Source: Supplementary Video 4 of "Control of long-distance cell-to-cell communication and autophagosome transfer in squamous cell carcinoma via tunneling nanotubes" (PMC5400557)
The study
The authors culture human head and neck squamous cell carcinoma cell lines and study tunneling nanotubes (TnTs), thin membrane tubes that link distant cells: how they form, what they contain and what regulates them.

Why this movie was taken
It is part of the examination of organelles in and around TnTs. Live SCC38 cells, with no inhibitor or genetic change stated, were labelled with CellTracker green CMFDA (green, general cell label) and LysoTracker (red, acidic endosomal/lysosomal vesicles) 30 minutes before recording. Single panel, fluorescence only. The supplement states one image every 5 min for 1 h, but the file has 17 frames, more than that schedule gives, so exact timing is unsure; no clock is printed. For organelle imaging, focus was reset by hand before each picture. Scale bar 10 µm.

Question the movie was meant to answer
Do the red-labelled vesicles change position over time relative to TnTs and the cells they link, and if so, how?

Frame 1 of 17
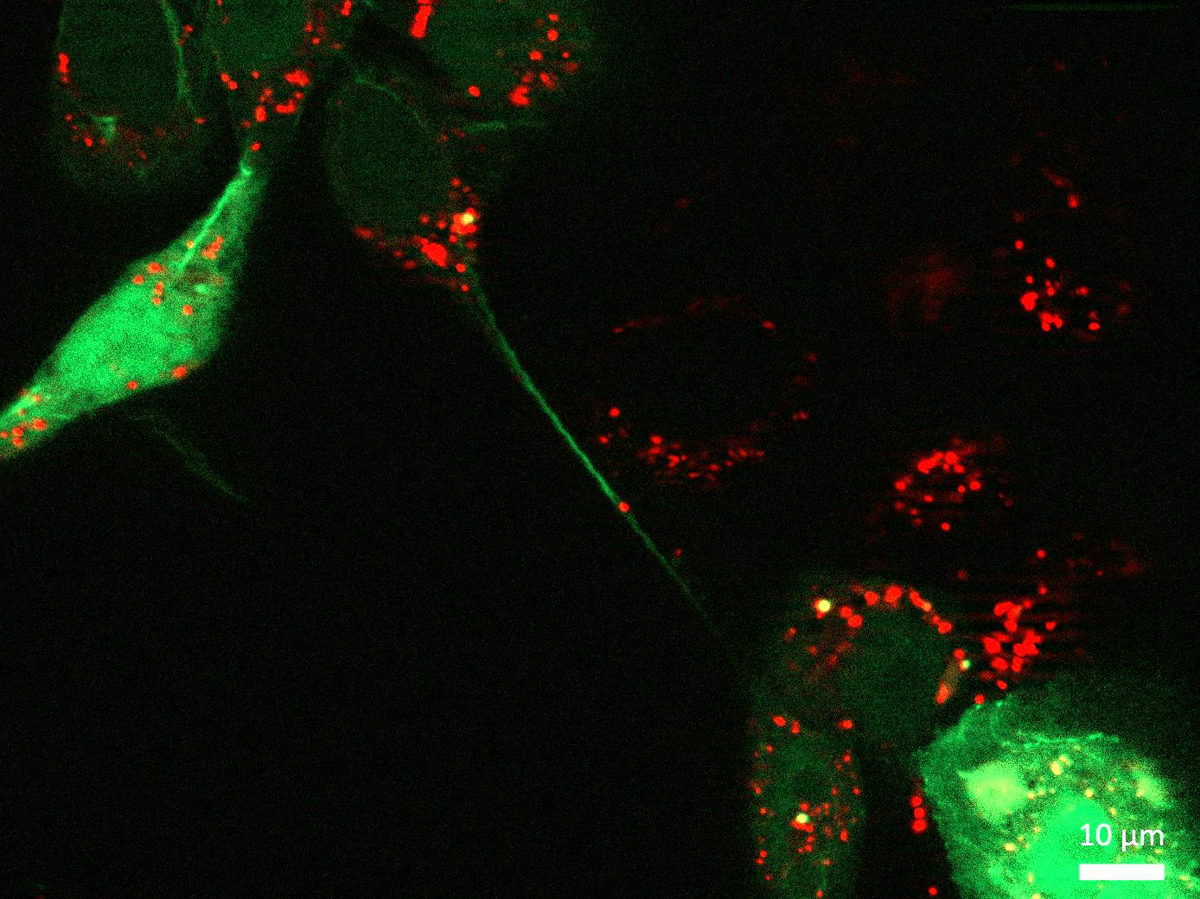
These SCC38 carcinoma cells are linked, or nearly so, by a tunneling nanotube, a thin membrane tube that can hang free of the substrate and, in other cells, carries organelles along actin and sometimes microtubules. CMFDA, trapped in the cytoplasm by esterases and thiol conjugation, fills the cells and the tube. LysoTracker accumulates in acidic late endosomes and lysosomes, which motors normally carry outward (kinesins) or back toward the cell centre (dynein). The movie asks whether these vesicles enter the tube and travel between cells.

At the start, one cell in the upper group sends a straight process roughly 50 µm toward a cell in the lower group. Its acidic vesicles crowd beside the nucleus at the tube's base, and a single vesicle already sits in or on the tube about two-thirds of the way along; a fainter one lies just beside the tube farther on. One frame cannot show which cell the vesicle came from or whether it is moving. The tube fades before reaching the lower cell, probably because it leaves the focal plane, so an open connection is not established. Elsewhere, lysosomes cluster around nuclei or line cell margins, including in cells with almost no CMFDA, so the cells differ in dye loading or retention but still keep acidic compartments.

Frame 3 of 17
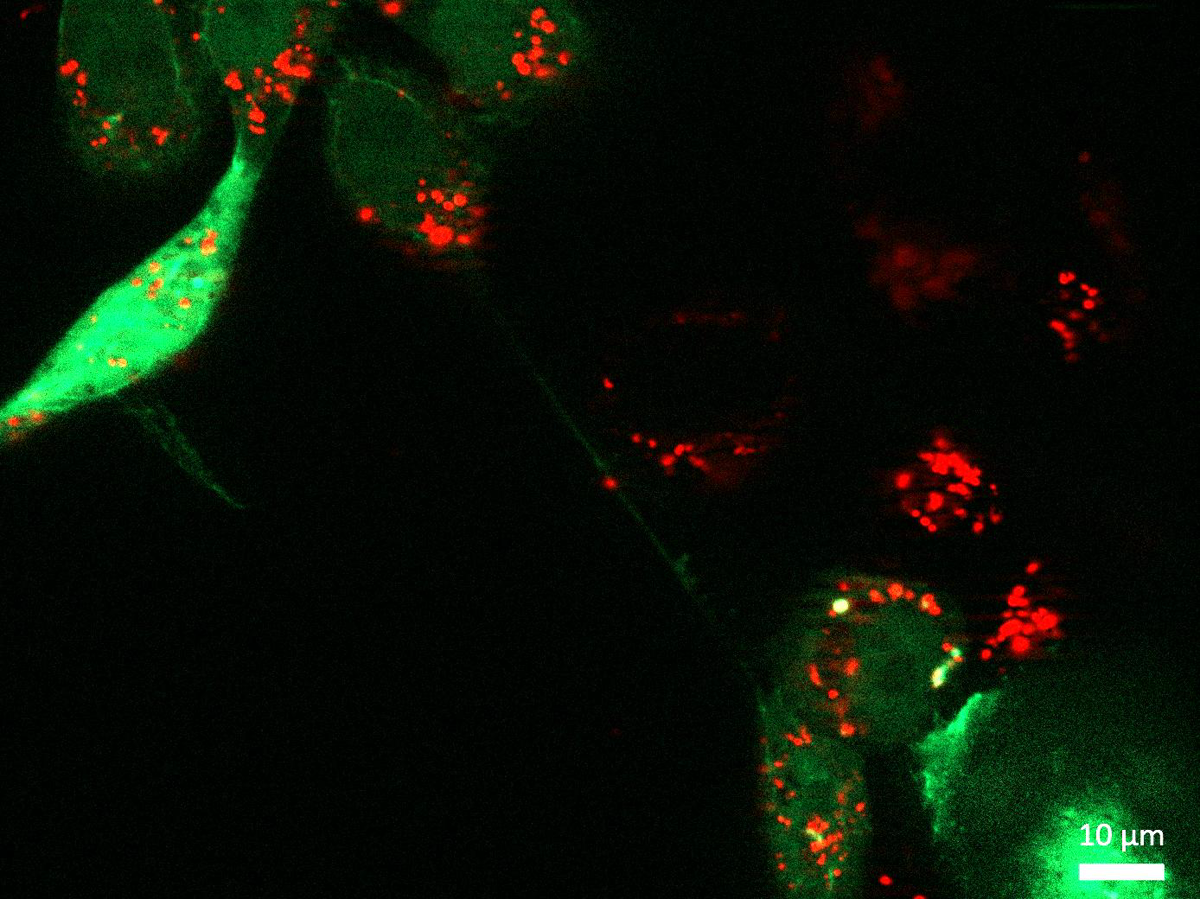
The tube's acidic vesicle is creeping back toward the upper cell, and it does not travel alone. It moves about 3.3 µm along the tube in two equal steps, and a short CMFDA-bright thickening just under 3 µm ahead of it makes the same moves, keeping its distance. The vesicle is therefore either tethered to a longer cargo or carried with the material inside the tube. The gap widens to a small side protrusion on the tube nearer the lower cell, which barely moves, so frame drift or sliding of the whole tube is unlikely. If images are 5 min apart, the net rate is only 5–6 nm/s, far below a typical uninterrupted motor run. Slow actin or membrane flow, or short runs with long pauses pulling a composite cargo, would both fit.

The fainter acidic vesicle that lay at the side protrusion is gone from view after the first frame; whether it moved off or left focus cannot be told. No other vesicle clearly enters the tube. The tube looks fainter, most likely from refocusing, yet can now be traced almost to the lower cells' margin. This makes contact more likely, but does not show an open channel.

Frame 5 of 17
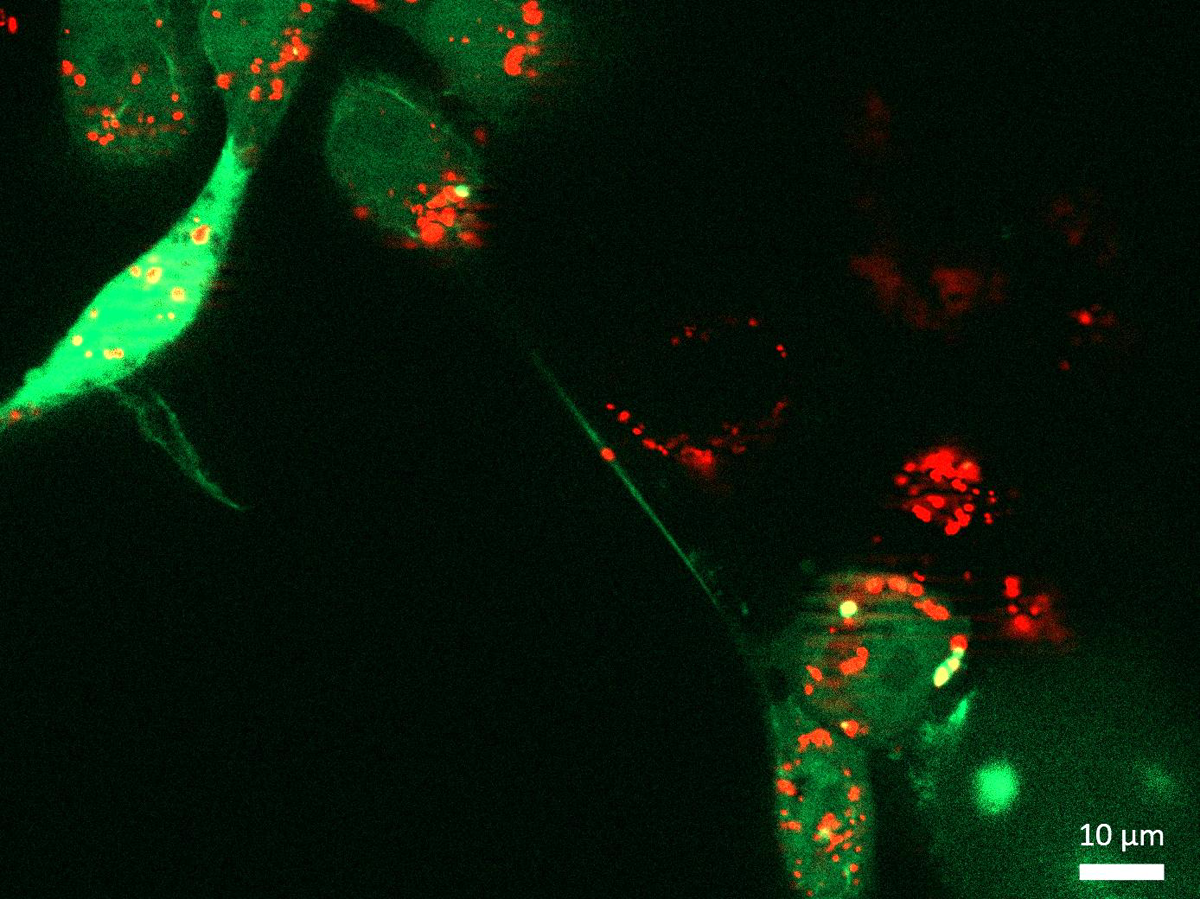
The tube's acidic vesicle keeps inching toward the upper cell, covering about 3 µm more along the tube in two short steps of similar size. The CMFDA-bright thickening ahead of it moves in step, still just under 3 µm away, and another bright stretch about 5 µm behind also holds its distance, so a length of roughly 8 µm is travelling as one unit. The side protrusion nearer the lower cells does not join in, so the whole tube is not simply sliding. Four consecutive steps the same way argue against random wandering. The fixed spacing favours a connected cargo, or flow of the tube's contents, over a lone vesicle stepping along a still track, although what powers it is not shown.

The tube shifts sideways by 1–2 µm while staying straight, and the lower cells shift slightly the same way. This fits a taut tube anchored to them, and it now traces to their margin; an open channel remains unproven. No second vesicle clearly enters.

In the upper cell, a CMFDA-bright compartment at the edge of the lysosome cluster comes back into focus; a similar one was there at the start. It may be an acidic organelle holding dye-labelled material.

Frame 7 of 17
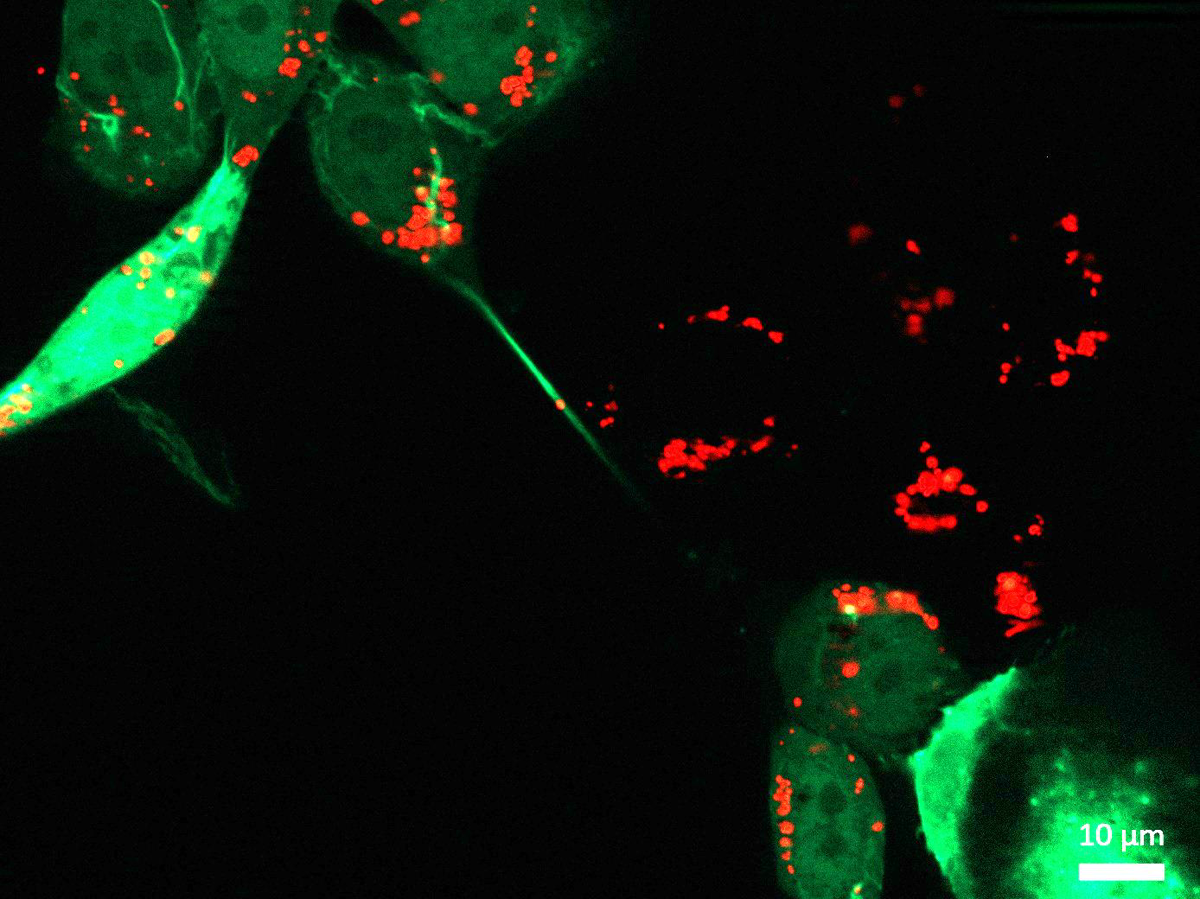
The tube's acidic vesicle continues toward the upper cell, first by about 2 µm and then by about 6 µm, its largest step so far. The CMFDA-bright thickening ahead of it makes the same 6 µm jump and keeps its lead of just under 3 µm, so the two are physically coupled or share one flow. The gap to the small protrusion nearer the lower cells widens by about 8 µm, so they are moving relative to the tube's far part. Unequal steps could mean runs broken by pauses, a flow that speeds up, or simply a longer gap between images.

Both ends of the tube come into view in turn. First the lower end widens into a CMFDA-filled cone that merges with the lower cells' margin, with a small dark gap beside it. After refocusing, the base widens smoothly into the upper cell while the far end fades, as expected of a tilted tube. Together these support a tube rooted in cells at both ends, although two joined margins do not prove one open lumen. The vesicle is still roughly 20 µm from the cell body, so delivery has not happened.

The round CMFDA-bright body noted earlier was probably part of a tall neighbouring cell, now cut at another height. Apparent lysosome regrouping elsewhere may likewise reflect focus.

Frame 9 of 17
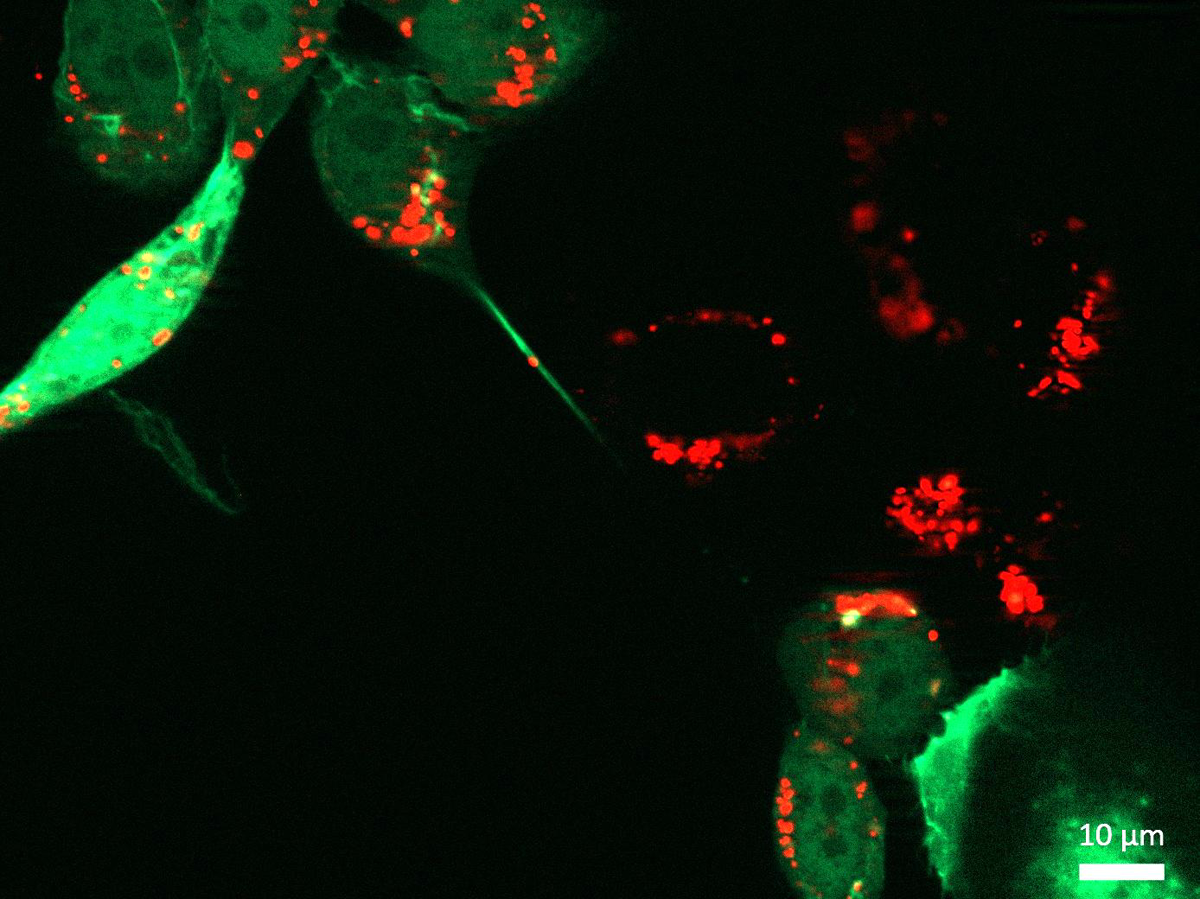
The tube's acidic vesicle keeps heading toward the upper cell, covering about 6 µm in two nearly equal steps of roughly 3 µm. That cell's nucleus and lysosome cluster hardly move, so the vesicle is truly approaching and now sits roughly 12 µm from the tube's flared base. The brightest stretch of CMFDA in the tube still leads it by just under 3 µm and advances by the same two steps. A vesicle and a dye-filled stretch moving together at an even pace look more like flow or hauling of the tube's contents than a single organelle walking on its own. At 5-min intervals the rate is about 10 nm/s, or 0.6 µm/min. That is somewhat below the 1–5 µm/min reported for actin retrograde flow along cell protrusions [PMC2518865], so a slow version of such flow is possible, and so are motor runs with long pauses. Eight successive moves in one direction make random wandering very unlikely.

No second vesicle clearly enters the tube, although many lysosomes sit just behind its base. Its far half fades out of focus, so contact with the lower cells cannot be rechecked. Elsewhere, lysosome rings and clusters change shape within CMFDA-poor cells, probably through both local movement and refocusing.

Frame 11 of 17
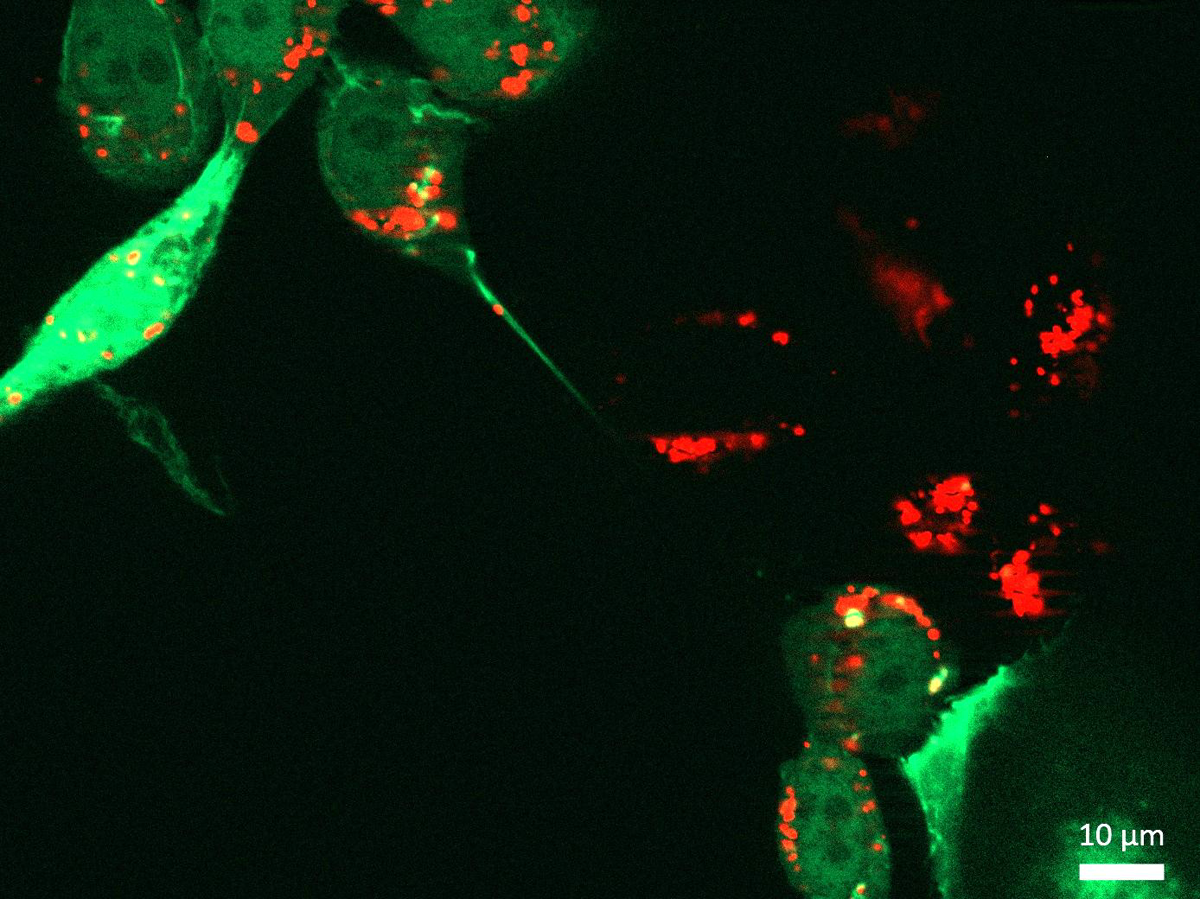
The tube's acidic vesicle has almost reached the upper cell: it moves another 7 µm or so along the tube, in steps of about 3 and then 4 µm, leaving roughly 6–7 µm to the base. Any drift of the upper cell or its lysosome cluster is much smaller, so this is still real transport. The vesicle has not reversed and shows no sign of slowing, so it meets no obvious barrier here.

The CMFDA-bright stretch ahead of the vesicle keeps pace and has now run up to the tube's root. A bright knob sits there on the edge of the flare, whose dimmer outline is still visible behind it. The knob is probably the leading end of the material moving in the tube, now piling up or bending where the tube meets the cell, although a changed focal plane could help to reveal it. Flow of the contents and motor-driven hauling of a composite cargo both remain possible.

The tube stays straight while shifting sideways by about 1 µm, as a taut tube would if its ends moved. Several CMFDA-bright compartments persist among the upper cell's lysosomes through refocusing, making stable organelles holding dye-labelled material plausible. No second vesicle clearly enters the tube.

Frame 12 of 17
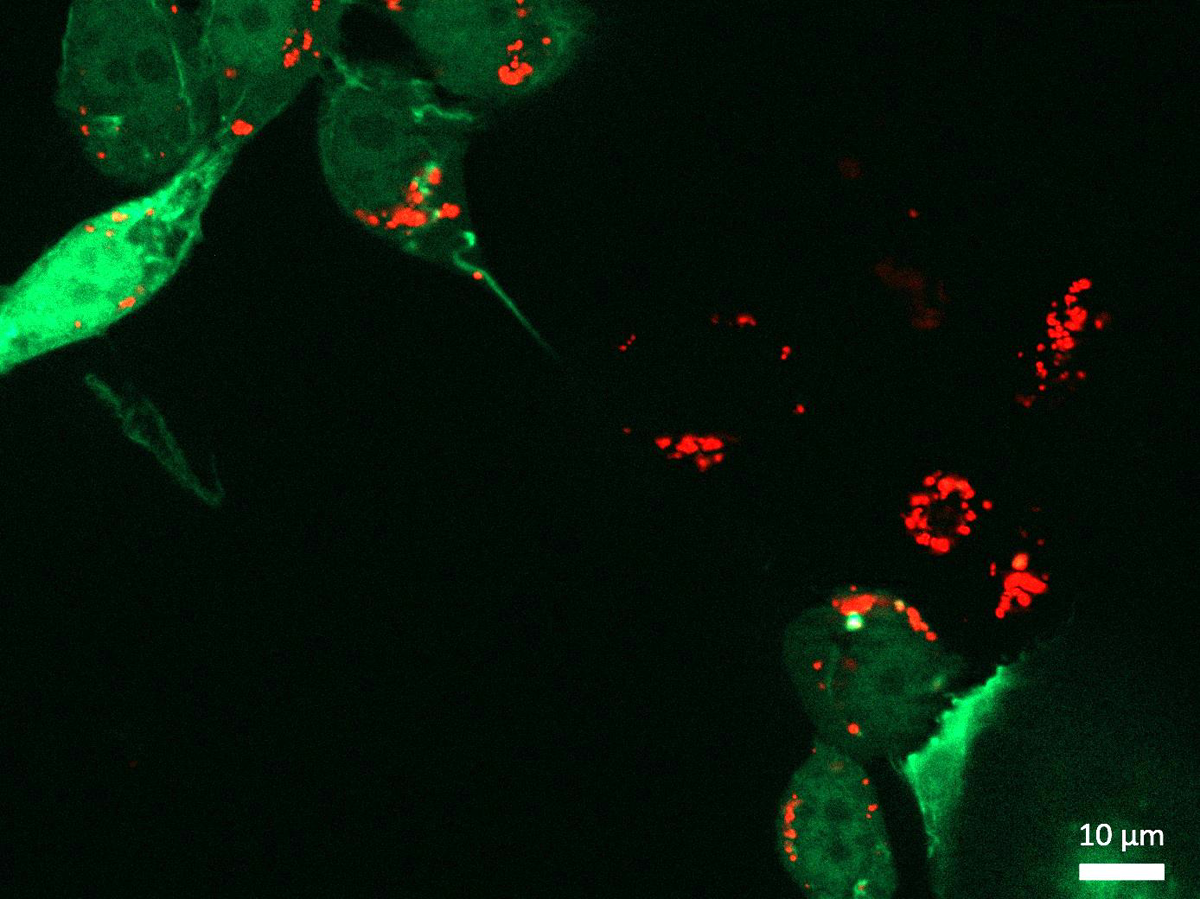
The tube's acidic vesicle is now at the upper cell's doorstep. It moved another 4–5 µm or so along the tube and sits about 3 µm from the root, while that cell's nucleus and lysosome cluster barely shifted. It does not slow down or reverse as it nears the cell. Successive steps of about 3, 4 and 4–5 µm suggest, if anything, a slightly rising pace, but uncertain frame timing makes this tentative.

The CMFDA-bright tube no longer runs straight into the cell: its root bends in an S just ahead of the vesicle, and the bright knob now lies about 3 µm farther into the cell. Bright material from the tube is probably being drawn in and folding at the root, with the vesicle following behind. The vesicle has not entered the cell body, so fusion or mixing with the lysosomes behind the root is not shown. The far tube fades earlier, more likely by leaving focus than by breaking.

The strongly labelled spindle cell shortens at its upper end and bulges: its bright tip draws back by about 3 µm, leaving a thin, vacuole-filled neck to its upper neighbour, while lysosomes in its body shift by 4–5 µm. Because they move too, refocusing alone does not explain it; the cell is probably retracting.

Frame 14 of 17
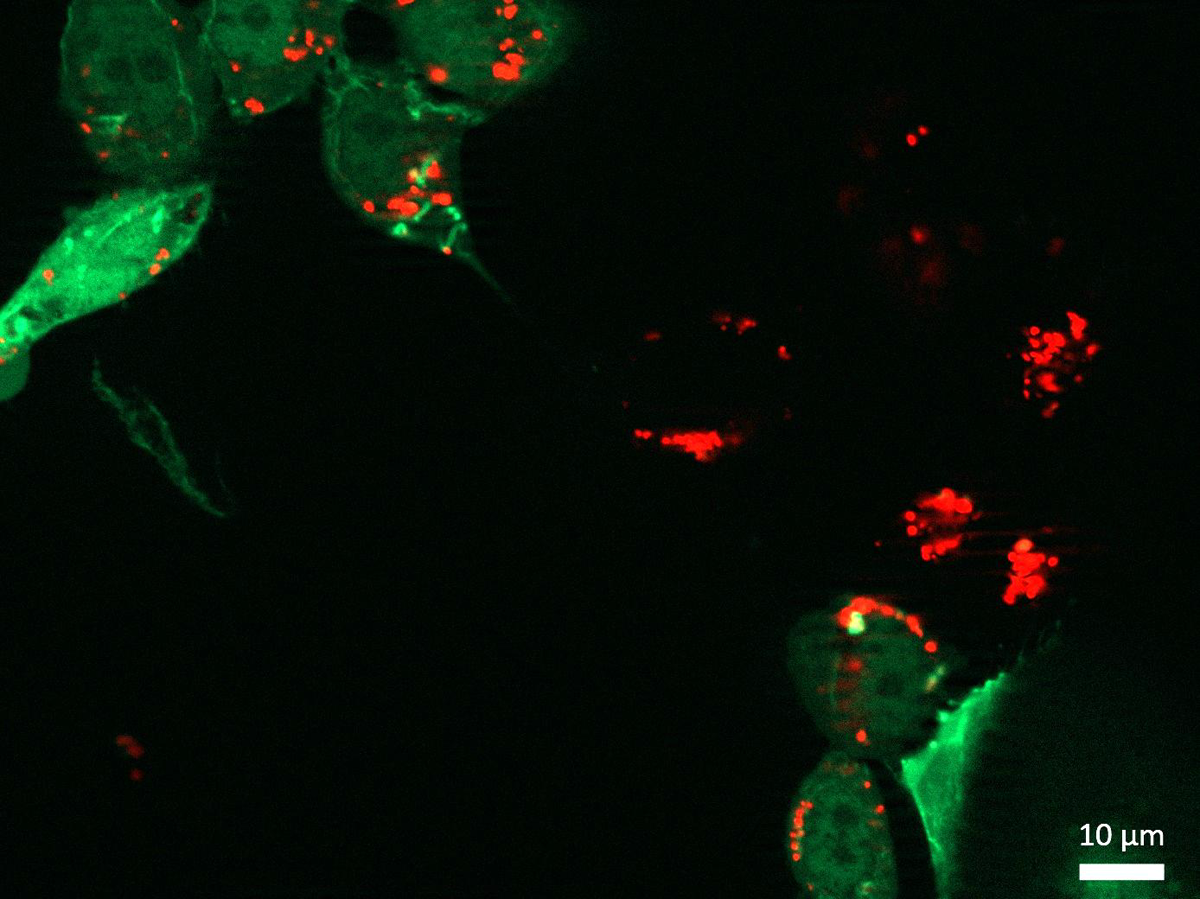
The acidic vesicle has reached the flared root of the tunneling nanotube, at the upper cell's margin. It advances about 3–4 µm relative to that cell in two steps of roughly 2 µm, so it moves more slowly than before. This undercuts the rising pace I suggested. The slowing coincides with a change in the path: the CMFDA-bright strand at the root first folds into a hairpin, with the vesicle on its inner limb and off the tube's axis, and then looks like a short rod inside the margin with the vesicle at its tip. The vesicle is thus probably arriving attached to, or just behind, a stretch of tube-derived material that crumples as it enters. Whether that stretch is folded membrane, a dye-holding organelle or bundled cytoskeleton is unknown. The vesicle remains about 5 µm short of the lysosome cluster, so arrival at the margin is shown, but not fusion or mixing. The visible tube has shortened; loss of focus and retraction both remain possible, and no break is seen.

The spindle cell pulls back farther, by about 5 µm at its tip, and ends bluntly. A faint strand still links it to its upper neighbour at first and then is no longer seen. A smooth, rounded, weakly CMFDA-labelled body, probably a bleb, comes into view beside its rear.

